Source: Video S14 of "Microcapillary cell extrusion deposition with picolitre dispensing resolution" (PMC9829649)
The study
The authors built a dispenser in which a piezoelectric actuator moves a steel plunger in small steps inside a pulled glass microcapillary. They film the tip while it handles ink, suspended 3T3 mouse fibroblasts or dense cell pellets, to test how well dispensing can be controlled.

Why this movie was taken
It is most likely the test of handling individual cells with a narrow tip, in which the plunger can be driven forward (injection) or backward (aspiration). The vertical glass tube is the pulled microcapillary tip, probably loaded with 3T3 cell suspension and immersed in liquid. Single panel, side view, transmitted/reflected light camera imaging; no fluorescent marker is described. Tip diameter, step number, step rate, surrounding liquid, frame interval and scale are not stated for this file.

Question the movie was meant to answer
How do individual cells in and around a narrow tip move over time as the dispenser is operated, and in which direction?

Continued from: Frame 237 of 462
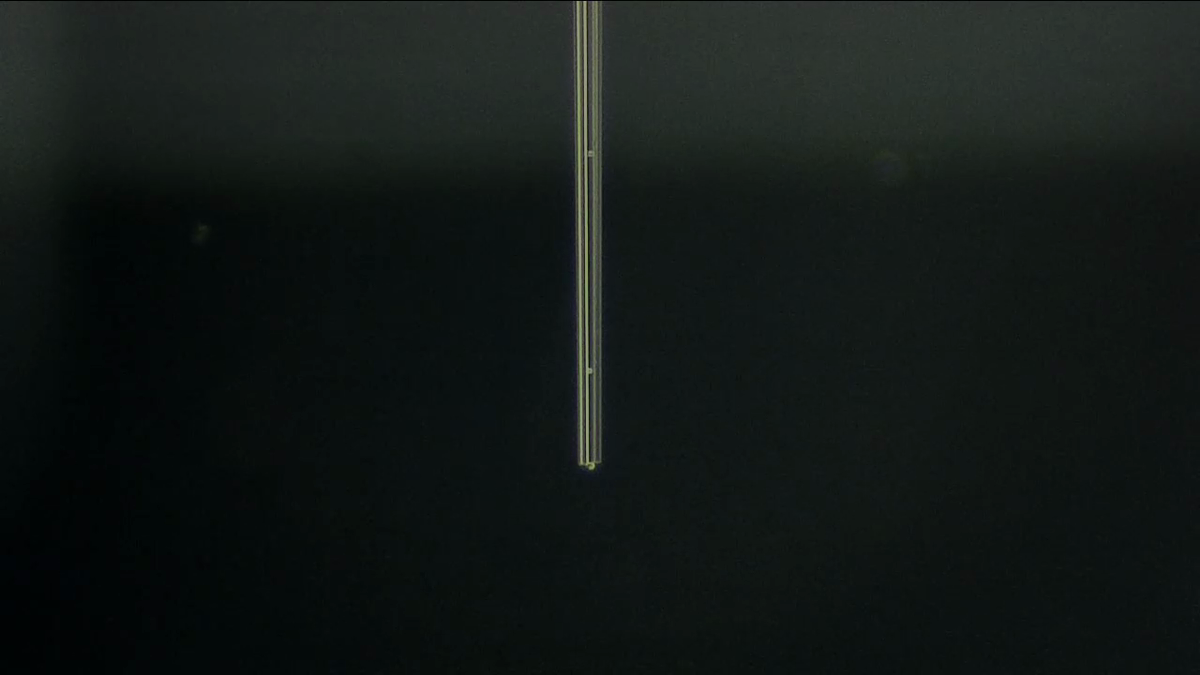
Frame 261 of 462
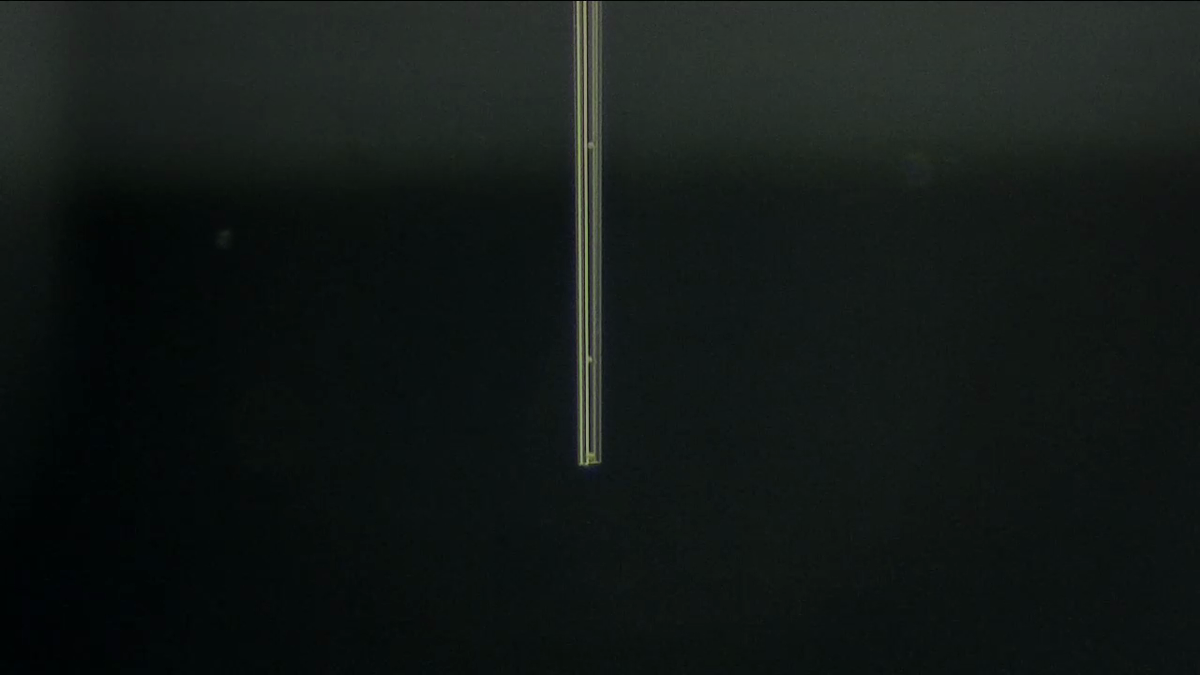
The liquid in the bore is drawn inward again, and it pulls the leading cell from the rim back inside the capillary. All three cells are nearly still at first, then creep inward together and gather pace, leaving the leading cell just inside the opening. Settling cannot lift cells denser than medium, and a pull that strengthens is better explained by renewed plunger withdrawal through a compliant dispenser than by fading pressure, though the plunger is unseen.

The leading cell moves nearly as far as the middle one and shows no obvious catch. This weakens the idea that it clung to the rim, and suggests it was still coupled to liquid at the mouth. The uppermost cell again covers only about three-quarters of the middle cell's distance.

Outside, both bodies keep their sideways drift, so aspiration still has no visible reach there. A cell can thus be held at the mouth and recovered before release.

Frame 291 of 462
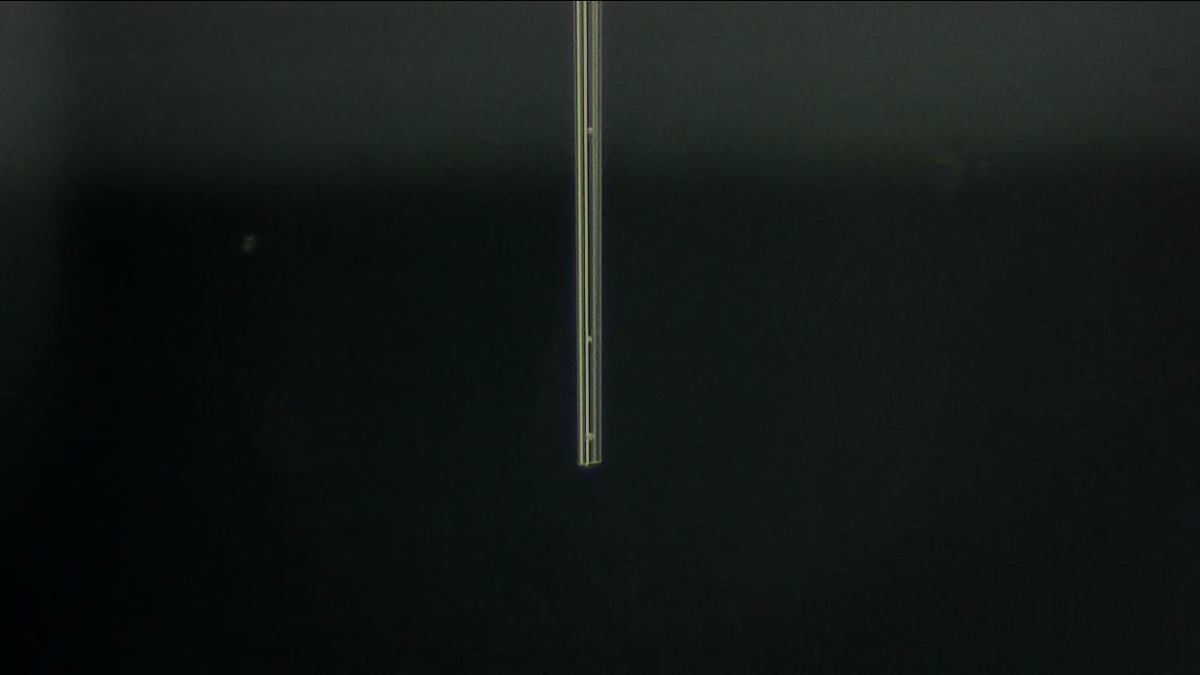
The inward flow now settles to an almost constant pace and carries all three cells up the bore, so the recovered leading cell sits a few cell diameters inside the opening. Since the second outward run ended, the outflow's decay, its reversal and this levelling have formed one smooth relaxation with a time constant of about 17 frames, much as after the first run (about 16), and both settle at nearly the same inward speed. A compliant dispenser absorbing a switch from forward drive to a steady inward pull would do this. Plunger withdrawal remains the likeliest source of that pull, though the plunger is unseen and passive suction could contribute.

The leading and middle cells move nearly equal distances and keep their spacing, so having been at the rim has left the leading cell free, with no sign of drag from adhesion. The uppermost cell again covers only about three-quarters as far. The repeatable ratio in both directions still fits slower liquid near the wall together with the wider bore higher up; this side view cannot show its depth in the bore.

Outside, both bodies keep their sideways drift, and no new cell is drawn in.

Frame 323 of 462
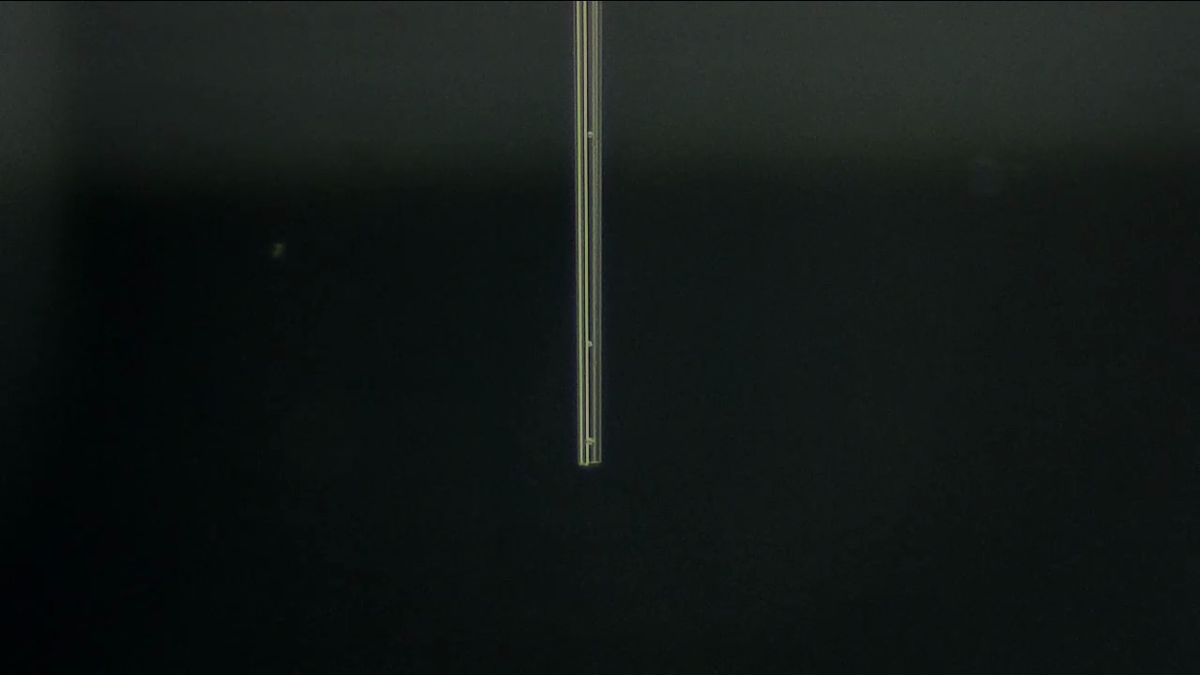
The inward flow in the bore fades and reverses, and all three cells turn back toward the opening with it. They creep a little farther inward, stall about a third of the way through the interval, then pick up quickly to a slow outward pace that stops growing and begins to ease before the end. From the turning point, the lowest cell covers about a quarter of its distance to the mouth. Settling contributes little to the pickup, because such small cells reach their settling speed almost at once. A brief switch from plunger withdrawal to forward drive remains most likely, since a sustained drive would keep quickening the cells as before; the plunger is unseen.

The withdrawal lasted about as long as the previous one and carried the cells almost as far. The leading cell is nevertheless closer to the mouth than after that withdrawal, because it started from the rim rather than from inside the bore. The cells keep their spacing to within what so small a movement can show, and none hesitates at the glass. Outside, both bodies drift sideways unaffected, and no cell has been released.

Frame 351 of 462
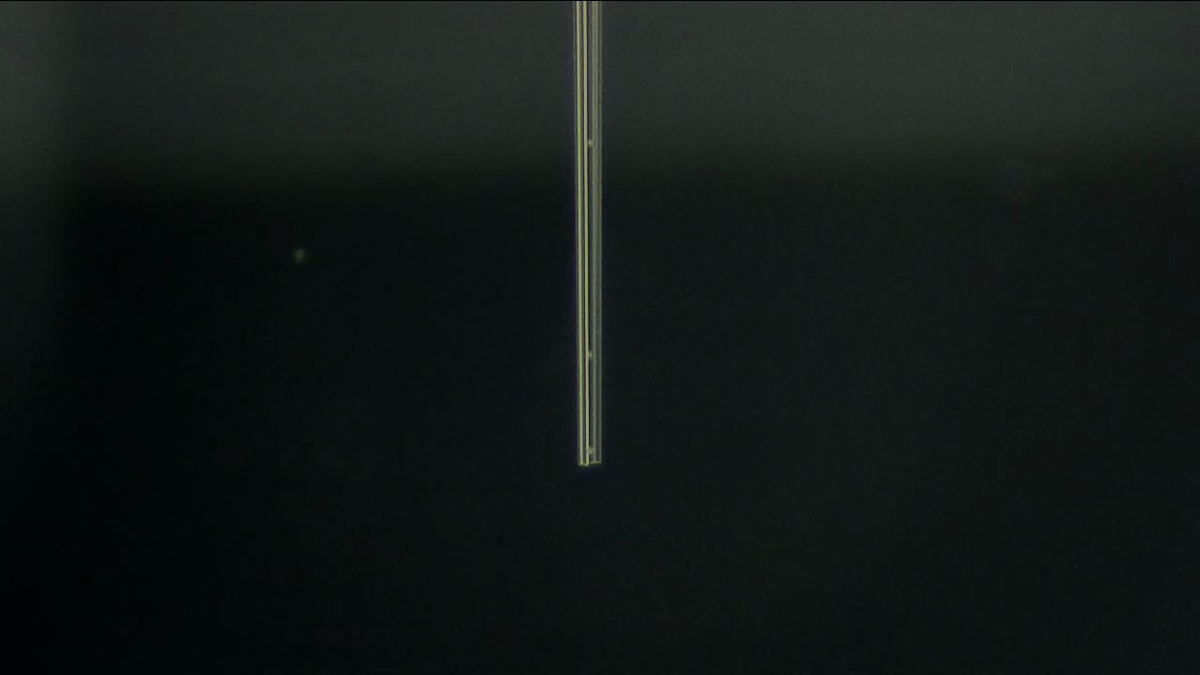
The liquid in the bore carries all three cells toward the opening in two phases: a faint outward creep that almost stalls, then a sudden quickening. The lowest cell covers roughly half of its remaining distance to the mouth, with most of that advance coming late in the interval. Settling cannot produce this, since all three cells speed up at the same moment, so renewed forward plunger stepping is most likely. The glass walls lose a little sharpness as the quickening begins, as in the earlier outward runs, which would fit the actuator shaking the tip. The creep before it could be residual pressure, sparse steps or some settling; the plunger is unseen.

The lower two cells move nearly equally and the uppermost about three-quarters as far, the same ratio as before. All restart together after the near stall, so the pause left none stuck to the glass. Their softer, slightly drawn-out outlines at the end fit blur from movement or vibration. Outside, both bodies keep drifting sideways, and no cell has been released.

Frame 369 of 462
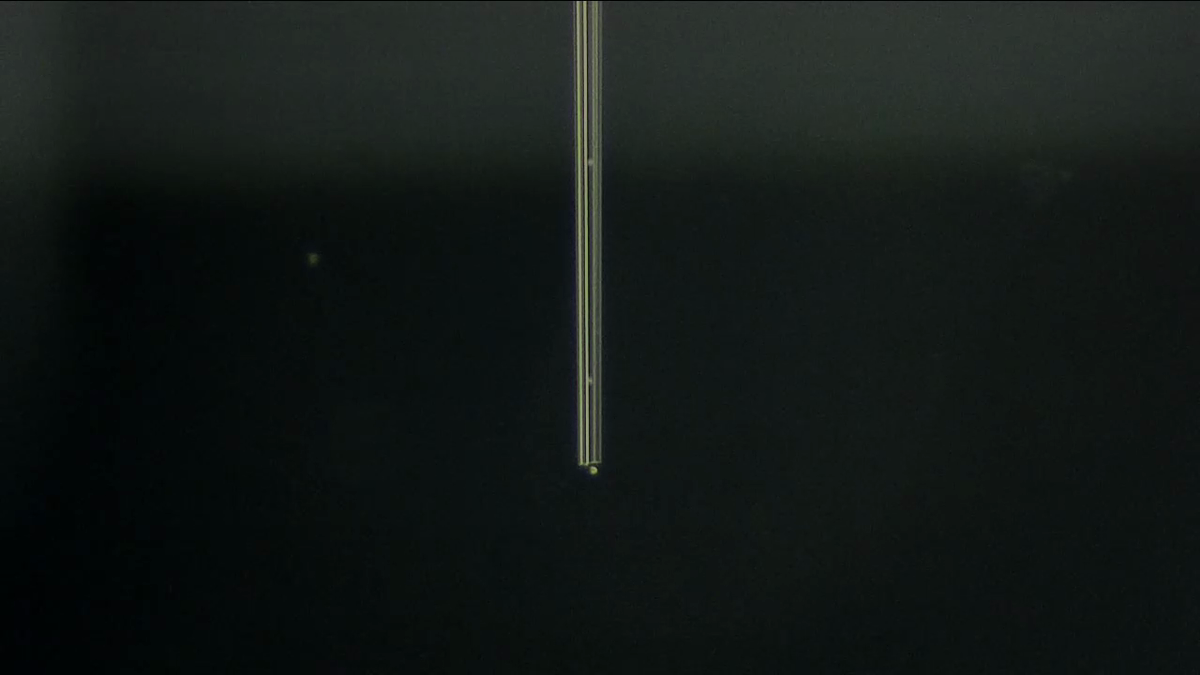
The outward flow pushes the leading cell through the mouth until its whole body appears to lie beyond the glass, farther than in the first attempt. The two cells behind it keep advancing, fastest in the middle of the interval and more slowly by its end, so forward plunger drive probably stops or slackens soon after the leading cell passes the rim, though the plunger is unseen.

Inside the bore, the leading cell keeps pace with the middle one, but it falls behind once it is outside. Liquid leaving a narrow opening spreads out and slows, so this lag is expected without any grip on the glass, although weak adhesion to the rim could add to it. The uppermost cell still covers about three-quarters of the middle cell's distance.

The expelled cell stays round; it stands out more clearly probably because glass no longer covers it. It shifts only slightly sideways, much less than the drifting bodies, so it probably still sits in sheltered liquid beside the rim. It has been ejected but not yet carried away.

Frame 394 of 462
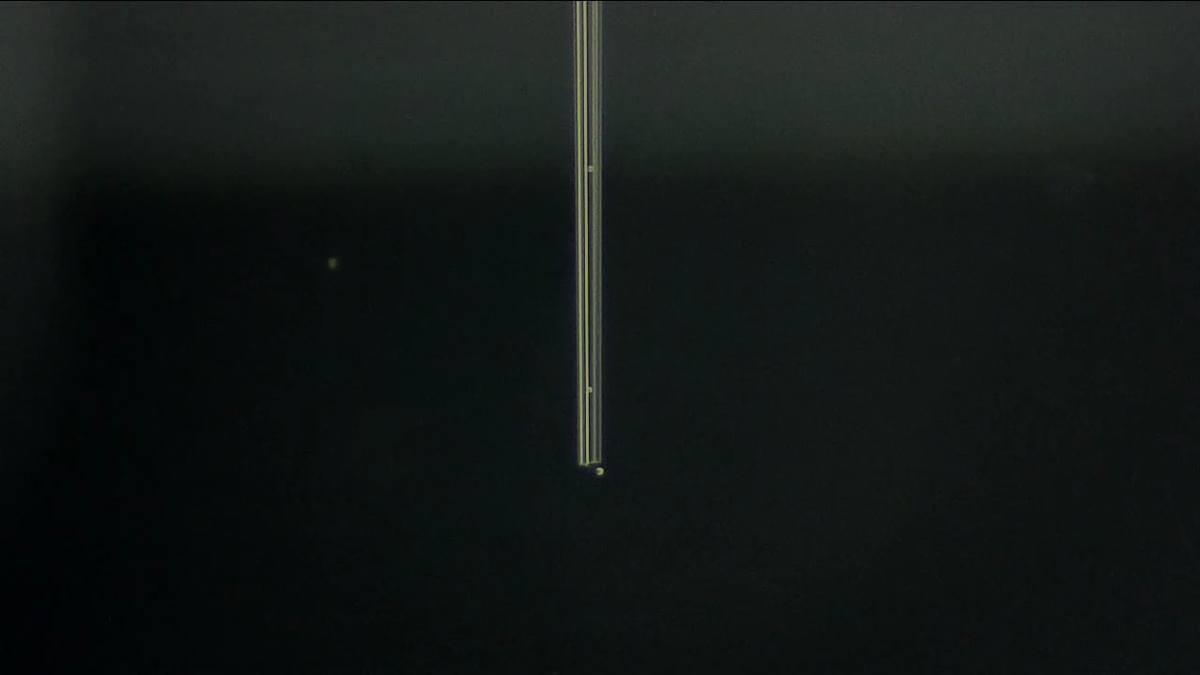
The outward flow dies away and leaves the expelled cell outside, where the bath current begins to shift it. The two cells still in the bore slow together and are almost still by about two-thirds of the way through the interval, so forward plunger drive probably stopped and the residual pressure ran down, though the plunger is unseen. The uppermost cell again covers about 70% of the middle cell's distance.

The expelled cell nearly stops moving outward and slides sideways across the mouth to below the capillary's outer edge, at a slow, fairly steady pace. It travels in the same direction as the drifting body but only about a third as fast, as expected in sheltered liquid near the glass. This argues against firm adhesion to the rim, though light contact could also slow it. It holds its height while the outside body keeps sinking, so free settling does not describe it; contact with the rim, an unseen strand or gentle upward flow could hold it up. The cell has uncoupled from the bore flow but remains within a cell diameter of the glass, still round and compact, with the next cell held behind it.

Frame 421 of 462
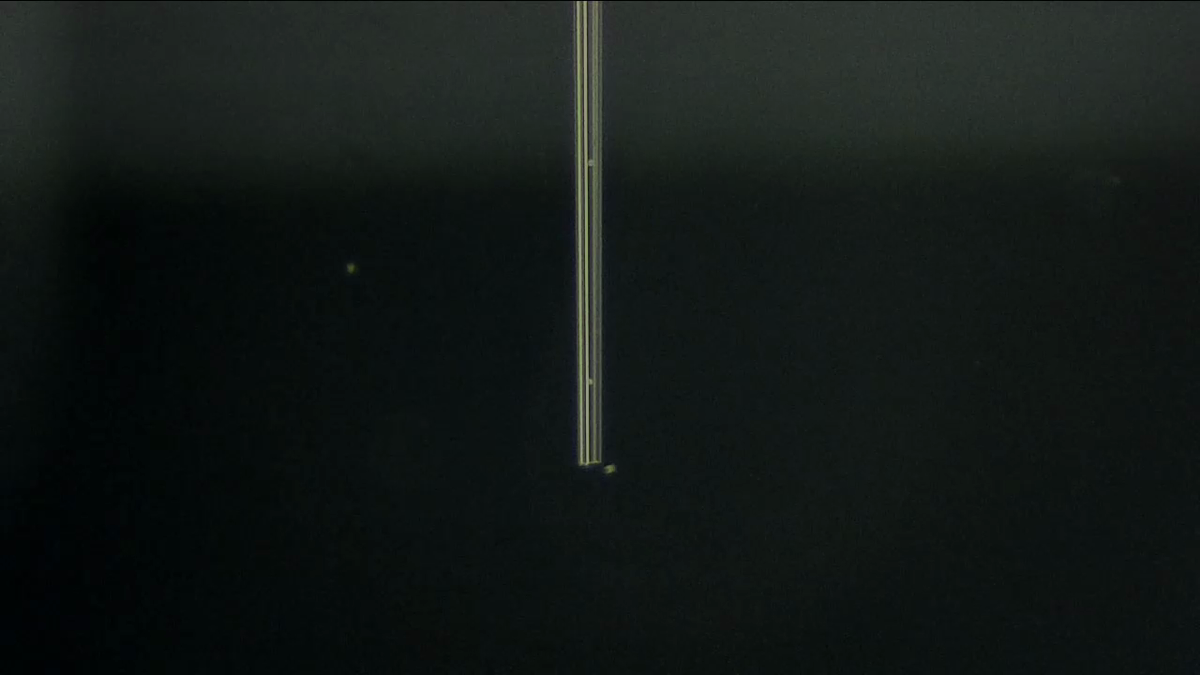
The liquid in the bore begins to be drawn inward again, and the two cells still inside turn back with it while the expelled cell stays in the bath. Both are almost still at first, then gather pace up the capillary. This repeated slow pickup fits renewed plunger withdrawal through a compliant dispenser, though the plunger is unseen.

The expelled cell is not drawn back into the mouth. For most of the interval it slides past the capillary's outer edge at about a third of the outside body's pace and hardly changes height, though that body keeps sinking. At the very end it darts outward and starts to rise, moving clearly faster than the outside body. The bath current alone cannot carry a cell faster than itself, so an extra local push must act. The glass walls lose sharpness at the same moment, which suggests that the tip is vibrating. In other systems a vibrating pillar drives a steady circulation close around itself (PMC6316184), so vibration-driven flow, or a jolt that freed the cell from light contact with the rim, are both plausible guesses. Its outline becomes elongated then; blur from the fast movement or tumbling could explain this, and damage cannot be judged. It is outside, but not yet clearly free of the tip's influence.

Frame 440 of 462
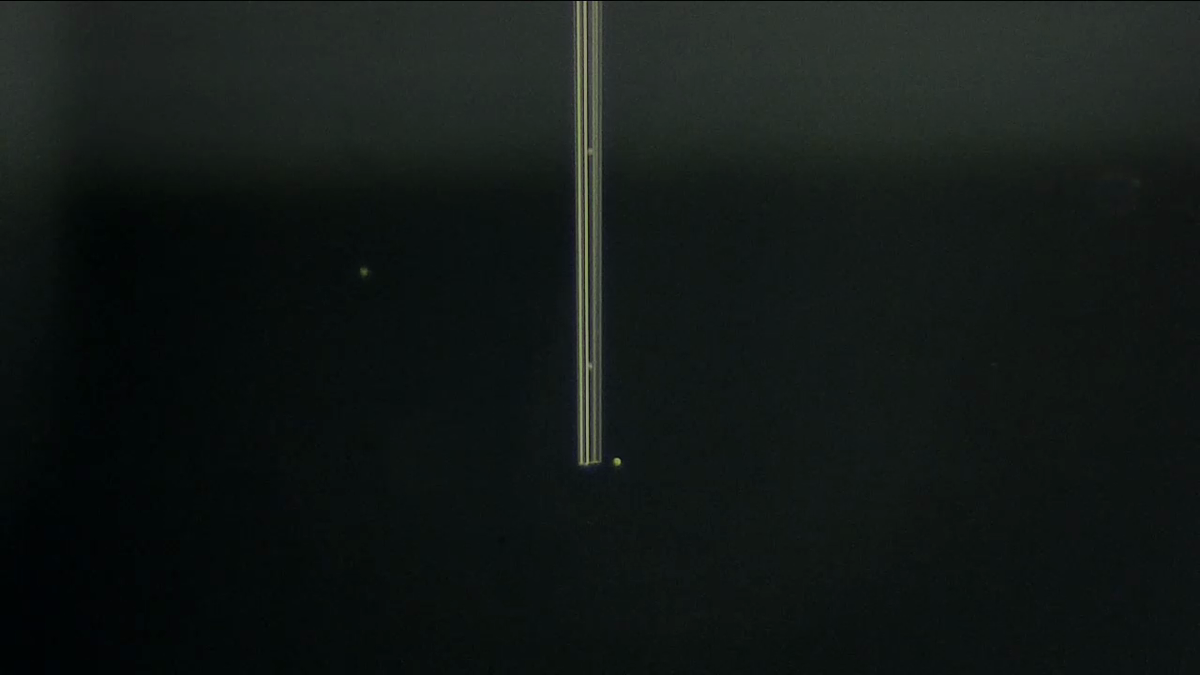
The liquid in the bore is drawn inward at a pace that doubles and then holds, and the two retained cells climb away from the mouth. This continues to fit plunger withdrawal, though the plunger is unseen. The upper cell again covers only about three-quarters of the lower cell's distance.

The expelled cell stays in the bath. Its dart outward and upward ends within the first few frames, leaving it level with the rim, and it then nearly stops while the outside bodies drift on. The dart lasts about as long as the glass walls stay blurred, and the cell settles into its stall as they sharpen again, so a brief vibration of the tip, or a jolt breaking light contact with the rim, probably moved it. The later stall, with a visible gap of about a cell diameter from the glass, may reflect slow liquid in the capillary's lee. Faint suction opposing the current, or an unseen sticky strand, could also contribute.

The cell is round again, so its elongation was temporary, fitting motion blur or tumbling. It does not sink, although the outside body does, so something local offsets settling.

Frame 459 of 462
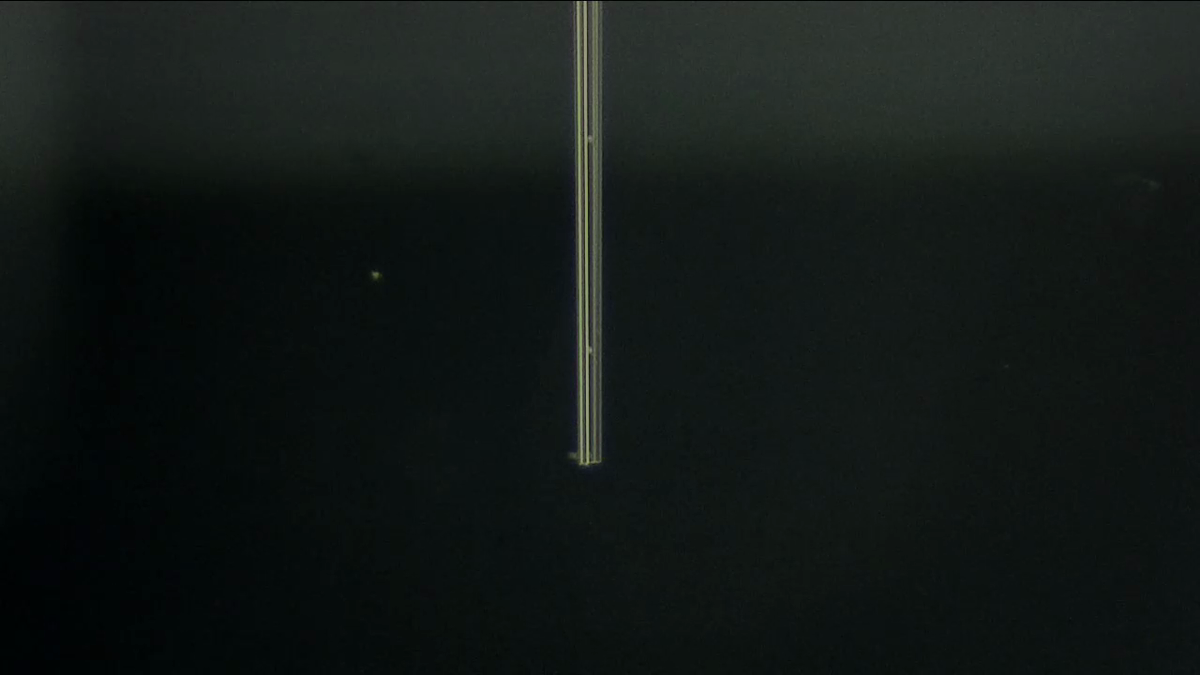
The expelled cell turns back toward the capillary against the bath current and ends beside its opposite outer edge, just above the rim. It stalls at first, then moves back faster and faster, already dim and drawn out before it reaches the glass and fainter still as it crosses. It crosses above the rim, so it passes in front of or behind the capillary, not through the mouth. Motion blur and the overlying glass explain its faintness, and damage cannot be judged.

Shelter in the capillary's lee can slow a cell but not pull it upstream. Suction could have started the return, but should draw the cell into the mouth, and the inward pace in the bore does not rise as the cell leaps. The glass walls lose sharpness again during the leap, as they did during its earlier dart, so flow stirred up around a vibrating tip is a plausible cause. A sticky strand swinging the cell around the tip also remains possible; neither the flow nor a strand is visible.

Both retained cells keep riding inward, the upper about three-quarters as far, consistent with continued plunger withdrawal. The outside bodies drift as before, so the bath has not broadly reversed. The expelled cell has not visibly re-entered the bore.

